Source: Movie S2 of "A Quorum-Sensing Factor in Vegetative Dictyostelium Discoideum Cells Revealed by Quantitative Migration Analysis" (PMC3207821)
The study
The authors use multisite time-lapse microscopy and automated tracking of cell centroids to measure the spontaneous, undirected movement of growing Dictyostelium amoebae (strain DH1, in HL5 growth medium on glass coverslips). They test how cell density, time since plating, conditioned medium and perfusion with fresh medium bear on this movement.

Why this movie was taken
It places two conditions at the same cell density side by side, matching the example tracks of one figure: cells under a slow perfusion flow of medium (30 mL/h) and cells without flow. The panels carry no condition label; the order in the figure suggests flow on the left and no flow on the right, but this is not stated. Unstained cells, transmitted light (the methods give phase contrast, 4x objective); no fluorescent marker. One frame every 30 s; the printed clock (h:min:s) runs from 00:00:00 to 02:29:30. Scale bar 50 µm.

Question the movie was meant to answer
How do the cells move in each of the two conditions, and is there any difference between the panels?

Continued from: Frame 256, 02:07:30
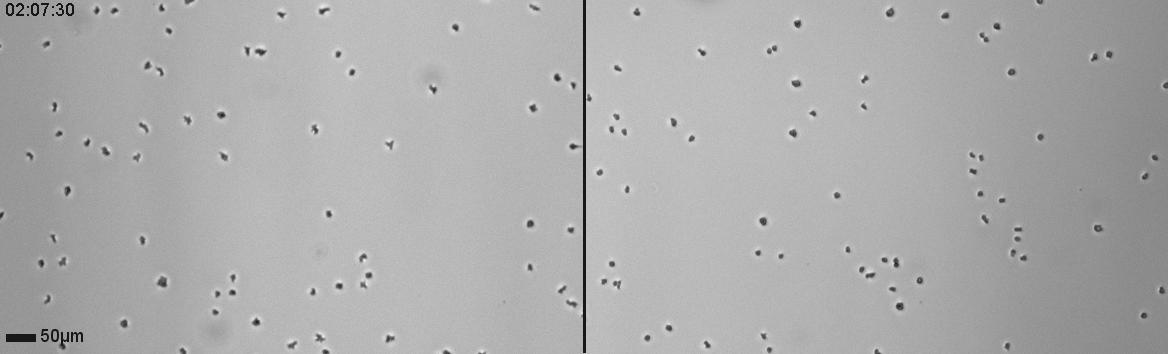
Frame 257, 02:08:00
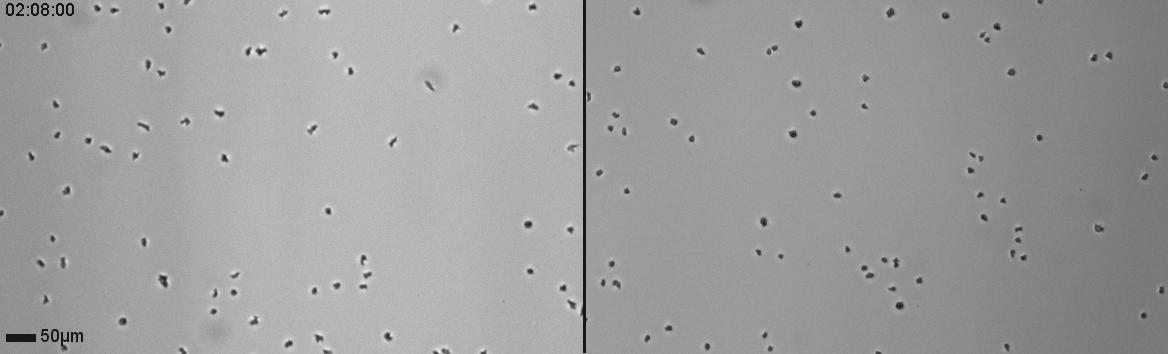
Right-hand amoebae are mostly recycling their fronts over these 30 s, and most centres shift by less than about 3 µm. In the loose trio near the divider, the upper cell splits into two lobes and the lower-right one gains a waist, but after the earlier reversals I would not call either a division. Around them, two elongated cells round up and another becomes squat.

One cell at the top does something different. It had a thin projection from a rounder body; now the bulk lies on the projection's side and a narrow tail trails opposite, with the centre about 3 to 4 µm farther that way. Probably cytoplasm flowed into the new front while the rear contracted, so the step from protrusion to body advance can work there, though one step shows nothing about persistence.

On the left, several cells stretch, one from compact to a thin rod, and shift about 4 to 6 µm on mixed headings, partly through reshaping. The contrast between panels is unchanged.

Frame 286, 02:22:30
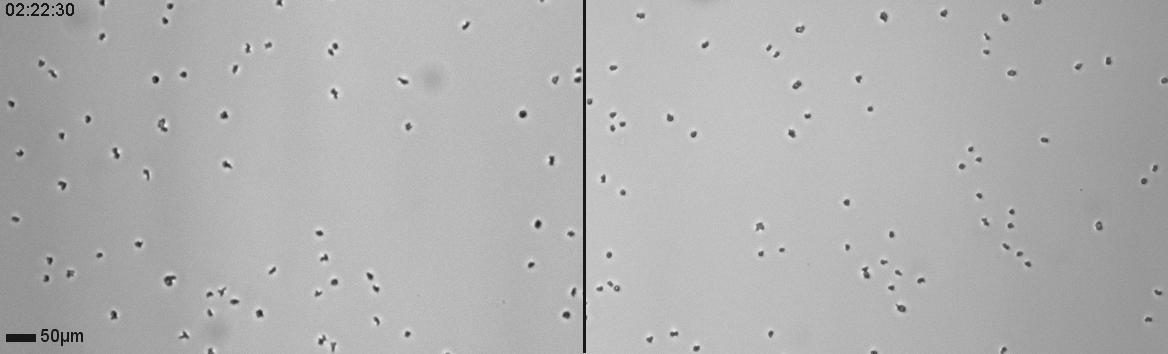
Left-hand amoebae again break contacts quickly and move on. Near the lower edge, a compact body resolves by about 2:09 into two cells, which crawl apart to about 55 to 60 µm by 2:21 and then hold that distance. They had been separate cells before they touched, so these are neighbours parting rather than daughters. Elsewhere there, one cell nets about 65 µm along a fairly steady path while a neighbour nets about 40 µm roughly oppositely, and the large lobed cell still reshapes almost in place.

Right-hand cells mostly exchange neighbours rather than disperse. In the file near the far side, one cell descends about 20 µm to touch another by about 2:15, and the pair then opens to about 25 µm. Meanwhile the file's top cell and a cell above it close from about 53 to 23 µm. A third cell crawls about 28 µm out by 2:17:30, then partly returns, netting about 15 µm. The farthest traveller leaves a touching partner in the lower cluster and nets about 48 µm, steadily but at only some 3 to 4 µm/min, so a heading can be held there without much speed. The loose trio near the divider still numbers three, so its lobes and waist at 2:08 were reshaping, not division.

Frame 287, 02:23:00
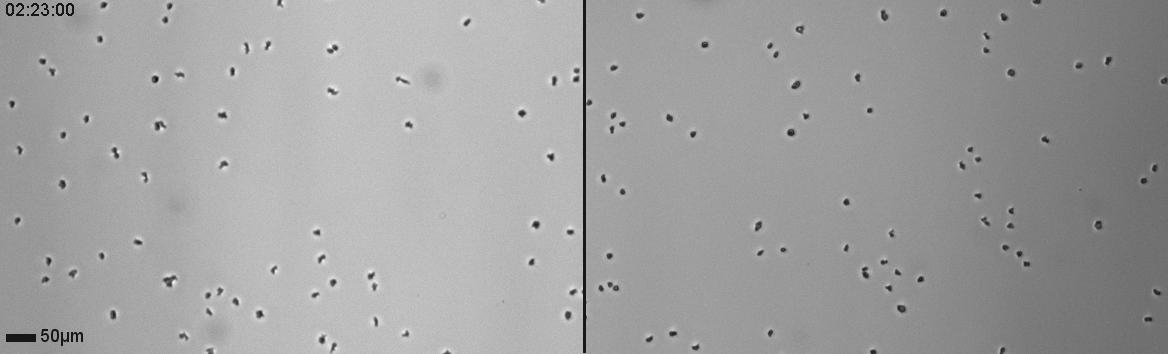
Right-hand amoebae are still rebuilding their fronts almost in place. In the file near the far side, the elongated top cell draws in to become compact and the lowest becomes squarish. Just above, two round cells turn triangular, consistent with several small pseudopods each, and a forked neighbour sharpens its notch. Their centres shift only about 1 to 2 µm. The isolated large cell rounds up around its pale centre, which could be a macropinocytic cup or vacuole, though contrast alone cannot settle it. The whole panel dims, so the cells' darker look is optical.

Left-hand cells reshape more boldly: one swings its long axis by about 90° while shifting roughly 6 to 7 µm, and another drags out a thin extension. Several move about 4 to 8 µm, some toward the divider and others away, partly through reshaping. Thirty seconds adds no new evidence about persistence.

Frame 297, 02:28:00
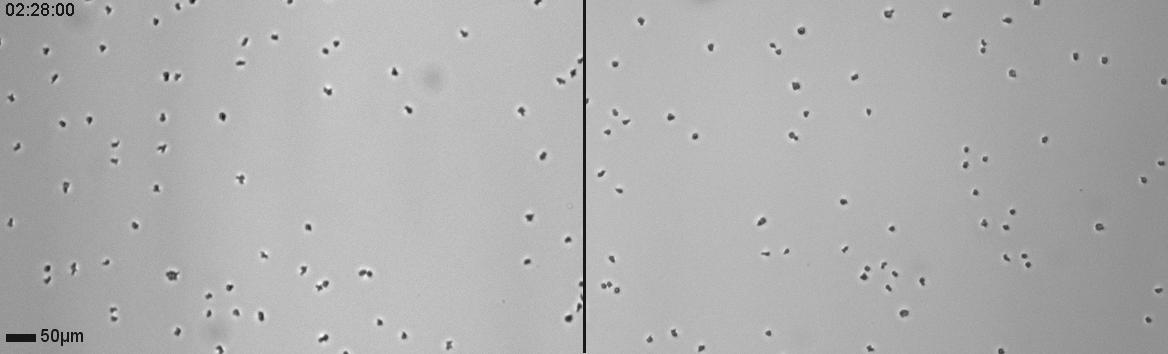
Left-hand amoebae still convert front competition into travel within a few minutes. One makes almost no headway until about 2:24:30, then settles on a heading and nets roughly 35 µm by 2:28, about 10 µm/min. Two others each move about 27 µm, one roughly toward the lower edge and one away from it, so headings remain mixed. A lobed body near the left side resolves into two cells that crawl about 50 µm apart, mostly after 2:25:30; these are neighbours that had met a few minutes before. Close by, another cell holds a waist from about 2:22:30, pinches in two and opens to about 27 µm, probably true cytokinesis. In both cases separation is quick. The large lobed cell still goes nowhere.

On the right, most cells net under about 10 µm. In the far-side file, one crawls about 17 µm along its neighbours, steadily but slowly, and a pair beyond it opens from about 28 to 39 µm. A two-lobed cell there rounds up, regains a waist by 2:27 and is triangular by 2:28, almost in place, probably because its fronts keep replacing one another.

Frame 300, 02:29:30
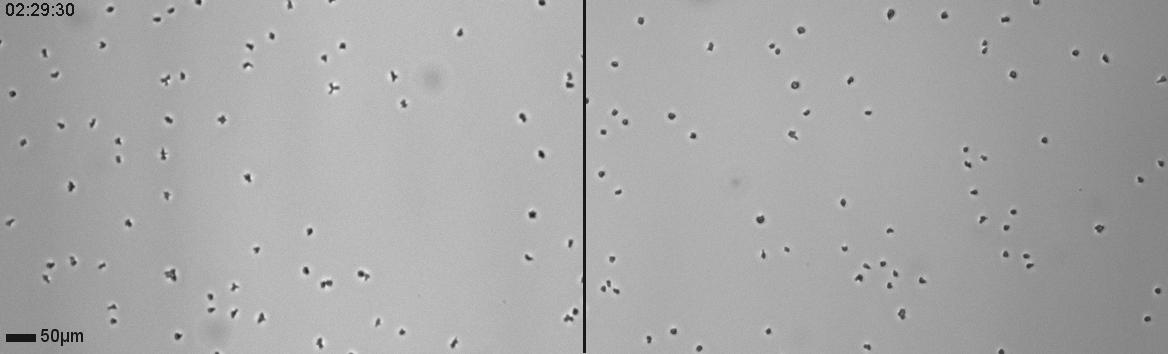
The two populations finish much as they began: both keep building fronts, but left-hand amoebae more often let one win. There, one cell turns forked, then four-pronged over about a minute with little headway, then gathers into a compact body and advances about 7 µm in the last 30 s, probably as rival pseudopods retract. Another stretches sideways, then nets about 20 µm. Neighbours move 10 to 15 µm on other headings, and the large lobed cell stays put. The left has slowed gradually, though: its mean net displacement over 10 min was about 29 µm near the start and is about 21 µm near the end, while the right stays near 8 µm. Rising density would fit, but so would time in the chamber.

On the right, a three-lobed cell becomes notched, then bent, moving only 2 to 3 µm. The isolated large cell loses its pale centre by 2:29:00 and regains pale patches by 2:29:30, which suits a brief macropinocytic cup more than a lasting vacuole, though focus could contribute. One pair opens from about 13 to 23 µm.

Both panels now hold roughly 60 to 70 cells, consistent with growth on both sides plus some arrivals from outside the field, so the difference lies in motility. Relief from a secreted inhibitor would fit if the left is perfused, but the movie alone cannot show it.

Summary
Growing Dictyostelium amoebae crawl by extending actin-rich pseudopods, gripping the glass and contracting the rear (known from other work). Both populations rebuild their outlines within 30 to 60 s throughout, but differ in how far this carries them. The typical left-hand cell nets about 20 µm in 10 min along a path of about 60 µm; the typical right-hand cell nets about 7 µm along about 25 µm. The difference is present by 00:05:30. Left-hand cells alternate pauses with runs at about 5 to 10 µm/min, including one of roughly 150 µm between 01:14 and 01:32, on mixed headings. Right-hand cells mostly reshape in place, with rare runs such as about 80 µm before 00:44. A few right-hand cells are instead displaced 18 to 35 µm within one 30 s step, probably after losing their grip; no attached left-hand cell that I could follow clearly did this. Cells divide on both sides, and numbers rise from about 40 to 50 to roughly 60 to 70 per panel. Left-hand daughters usually disperse, whereas right-hand relatives often stay in loose groups. The left slows gradually, by about a quarter, while the right does not change, so the gap shrinks but is still more than twofold at 02:29:30.

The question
The movie answers partly. Left-hand cells clearly move farther, mainly because they take longer steps, and they keep a weak memory of heading for several minutes; right-hand cells keep almost none, yet remain alive, dividing and protrusive. Compare 00:00:00 with 00:05:30 for early onset, then 01:03:00, 01:32:00 and 02:29:30: several right-hand groups remain recognisable near their original places, while the left-hand arrangement is largely remade. The mean displacement of the left-hand population stays within about 3 µm per 10 min, so drag cannot explain its speed. If the left is perfused, as figure order suggests, flow goes with faster movement, consistent with dilution of a secreted inhibitor. The panels do not confirm that assignment: loose bodies drift near the glass in both. They show one field each and cannot separate dilution from nutrients, oxygen or shear.

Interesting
First, right-hand cells protrude yet rarely advance, and some slip. The control point may be front stability or adhesion rather than actin assembly; I am fairly confident of the pattern, unsure of the cause. Factors that accumulate in growth medium are reported to lower adhesion as well as motility (PMC7982419). Image an F-actin or PIP3 reporter at high magnification, with interference reflection for contact.

Second, daughters disperse on the left, to about 55 to 80 µm, but often linger on the right. Poor motility could therefore create local clusters that concentrate secreted factors, reinforcing slowness. The dispersal difference is moderately sure, from few divisions, because touching neighbours can mimic daughters; the feedback is a guess. Track lineages and relate speed to local density, with and without flow.

Third, large cells in both panels, notably the left's lobed one (about 60 µm net in the whole movie), reshape for long periods without travelling far. They might be multinucleate after failed cytokinesis, or busy with macropinocytosis; low confidence, since neither nuclei nor cups are resolved. Label nuclei and give fluorescent dextran, then compare speed with nuclear number and uptake.

